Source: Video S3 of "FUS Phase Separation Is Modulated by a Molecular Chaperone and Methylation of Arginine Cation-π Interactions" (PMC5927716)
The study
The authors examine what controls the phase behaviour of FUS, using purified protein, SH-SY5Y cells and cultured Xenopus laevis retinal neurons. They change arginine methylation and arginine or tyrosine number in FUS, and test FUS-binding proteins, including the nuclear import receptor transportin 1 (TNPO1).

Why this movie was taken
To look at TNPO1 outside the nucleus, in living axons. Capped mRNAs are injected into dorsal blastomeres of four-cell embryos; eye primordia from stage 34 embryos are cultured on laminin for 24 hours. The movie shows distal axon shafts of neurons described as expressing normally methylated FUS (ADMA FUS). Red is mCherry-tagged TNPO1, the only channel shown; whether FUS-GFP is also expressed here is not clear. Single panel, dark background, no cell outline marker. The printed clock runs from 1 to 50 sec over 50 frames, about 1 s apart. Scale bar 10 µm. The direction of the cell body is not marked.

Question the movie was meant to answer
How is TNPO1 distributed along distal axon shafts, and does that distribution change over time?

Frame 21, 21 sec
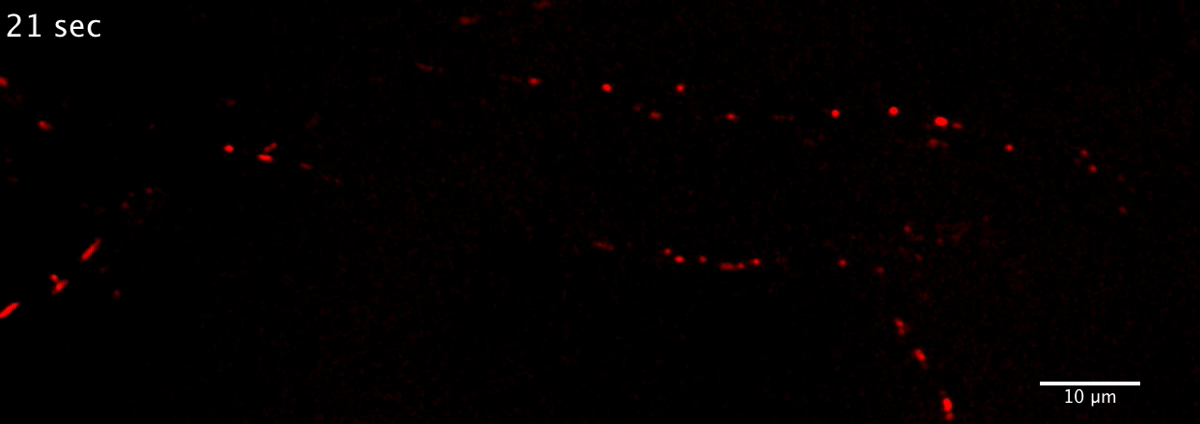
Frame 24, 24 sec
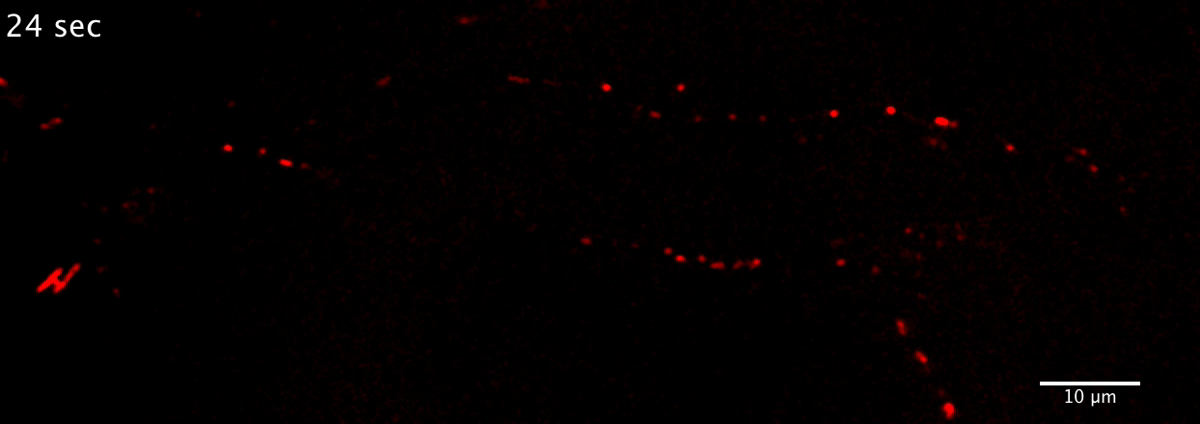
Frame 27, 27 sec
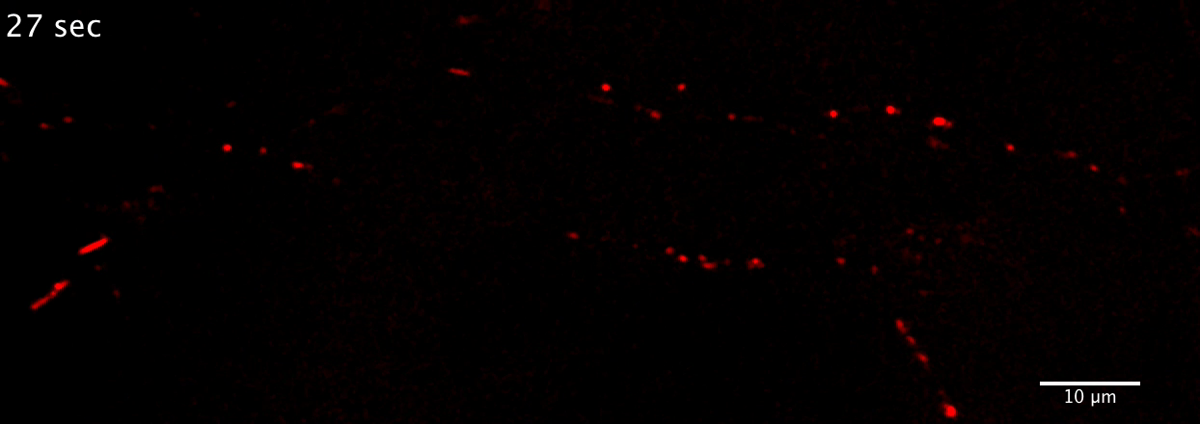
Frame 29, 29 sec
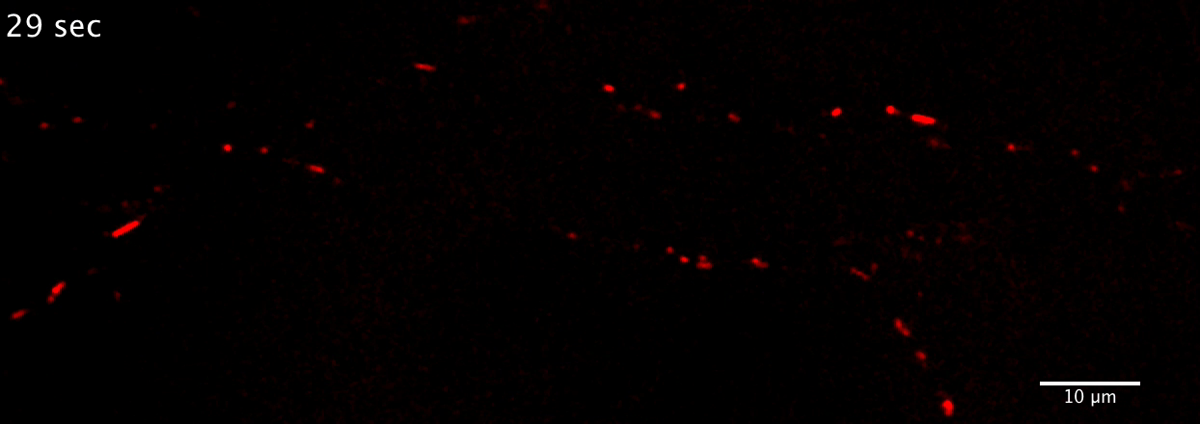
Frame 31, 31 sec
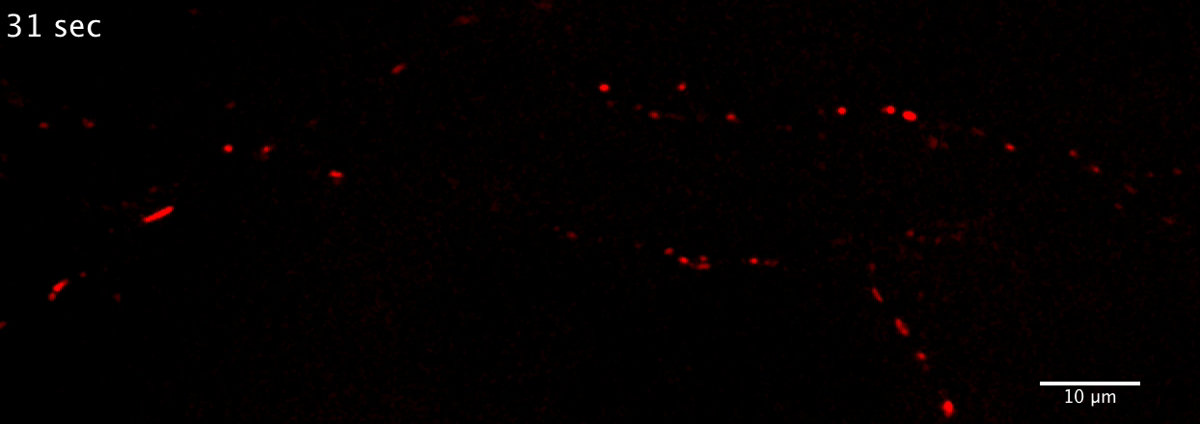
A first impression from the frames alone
The cluster changes composition as two carriers pass: one lobe vanishes, a new one appears, and one carrier leaves dimmer. Seen: at 22-23 sec the cluster is a central bar plus a distinct upper lobe. That lobe lies on the line the 3 µm carrier takes at 24 sec. From 27-29 sec the bar is in about the same place, but the upper lobe is gone and a small lobe sits on the opposite end, on the side where the long-running carrier left. The long-running carrier, bright and compact before contact, looks thinner and dimmer at 27-30 sec. Inference: the passage may not have been exchange-free. The 3 µm carrier may have swept up one lobe while the other carrier left material behind, as in kiss-and-run, hitch-hiking or tether hand-over. The notes stress passage without pooling and do not account for the lost lobe. Alternatives: the lobe shifted about 2 µm along the cluster, or the dimming is a focus change.

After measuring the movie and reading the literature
Granule cluster changes shape as carriers pass
In one event, a stationary cluster of the import receptor TNPO1 in a frog nerve fibre lost one lobe and gained another as two moving carriers went by; its total brightness fits material shifting inside the cluster, but the saturated video cannot rule out a hand-over.

A stationary, three-armed TNPO1 cluster lies at the lower left of the field. At 21-27 s two bright carriers cross it in opposite directions. The first reader saw one lobe vanish, another appear, and one carrier leave dimmer, and suggested an exchange of material. This is one event (1 of 1 double passage).

The shape change is real. The upper lobe holds position for over 20 seconds, is covered by the 3 µm carrier at frame 24, and is gone by 25-26. A lobe at the opposite end is clear at 29-34. The dimming is weaker: the long-running carrier had already fallen from 25.6k to 15.9k before contact and was still 16.0k at frame 28. Only frames 29-30 are lower, at 11-13k, near the edge.

The direct test of a pick-up is limited. Carrier cores are saturated, and adding a lobe to real frames with clipping shows that a collected lobe would raise the 3 µm carrier by only 3-7k. It rose by about 2k, or 5 percent, against 6 percent for the one lobe-free control passage. That leans against pick-up but does not exclude it. The timing also favours some effect of the passage, although 12 percent of similar windows around stationary spots lose their spot anyway.

The cluster itself is less saturated and more telling. Without the lobe, the bar holds 19-22k. Afterwards the cluster reads 26-30k, close to its earlier 27-31k and to the 26k predicted if the lobe simply moved onto the bar. The long-running carrier could have supplied at most about 5k, which falls short. The cluster also reshapes with no carrier crossing it: its right arm drew in before 19 s, and a lower lobe regrew at 41-46 s and was gone by 49 s. The best account is therefore rearrangement within the cluster, at about 0.6, with a swap at about 0.2.

What is seen is the lobe change and the sums. Whether the same material moved, whether a carrier caused it, and whether all objects share one axon are untested.

The source paper uses the movie only to show TNPO1 in motile axonal granules; Figure 7 and S4 plot no tracking or exchange. Static and oscillating RNA granules that join and leave endosomes are known in these neurons, and a related import factor shows mostly stationary, fluctuating axonal spots. I found no report of this event in a limited search; it is a small instance of known granule dynamics.

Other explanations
A. Swap: the 3 µm carrier took the lobe and the long-running carrier left material. For: timing; a bridge joins the long-running carrier to the bar at 26-27; clipping hides most of a pick-up; 54.7k at frame 28. Against: if the bar (about 20k) gained only 4-5k it should read 24-25k, but 26.4-29.8k is seen; the axial profile shows no added bump; 48.8k again at frame 29. About 0.22.
B. Deposit by the long-running carrier with the lobe kept in the cluster. For: dim at 29-30. Against: most dimming precedes contact, frame 28 equals frame 23, the cluster does not rise. About 0.1.
C. Focus or blur explains the lobe change. Against: the bar stays bright and sharp and the lobe never returns. It may explain some carrier dimming: a nearby punctum falls from 2.8k to about 2.0k over frames 22-31, and 0.5 s exposures were used for FUS-GFP imaging in this preparation. About 0.05 as the whole explanation.
D. Something else, about 0.03.
Separate axons: the projection shows two lines at lower left; without a membrane marker, whether carriers and cluster share an axon is untested. This is compatible with the best explanation.

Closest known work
Nearest opened: PMC6333918 (selected passages), Xenopus retinal axons: RNA granules are static, oscillatory, slow or fast, switch states, and associate with and dissociate from endosomes. Same: cell type and granules with changing motion and partners. Different: RNA and Rab markers, no TNPO1; the passages read do not describe a lobe lost as a carrier passes.
PMC11982482 (opened, selected passages): the import factor KPNA1 in DRG axons; spots mostly stationary with bidirectional fluctuation, partly moving with endosome/lysosome factors. Same: import factor in axonal puncta. Different: another importin and neuron type; the passages read do not describe cluster remodelling.
PMC6890474 (listing only): RNA granules hitchhike on lysosomes via annexin A11; a possible pick-up mechanism, untested here.
PMC4705540 (listing only): fusion and fission of moving and stationary axonal mitochondria; different organelle.
Left as new: only that a TNPO1 cluster changes lobes within seconds, in one cluster.

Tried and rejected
My first reading was that pick-up should raise the 3 µm carrier to about 53k and was therefore excluded; injecting a lobe with clipping showed only +3 to +7k is expected, so that argument was withdrawn. A chance check for the timing: 217 of 1855 overlapping windows (12%) around any stationary spot end with the spot missing 6-8 frames later, and 1 of 4 spots near a carrier was lost; windows are not independent and include faint spots, so no significance is claimed. Fixed-area columns of a check missed the cluster and were discarded. Two-seed watershed splits were unstable; the four-seed split was used. Tests that cannot be run: unsaturated raw data, faster sampling over frames 24-25, photoconversion, membrane marker.

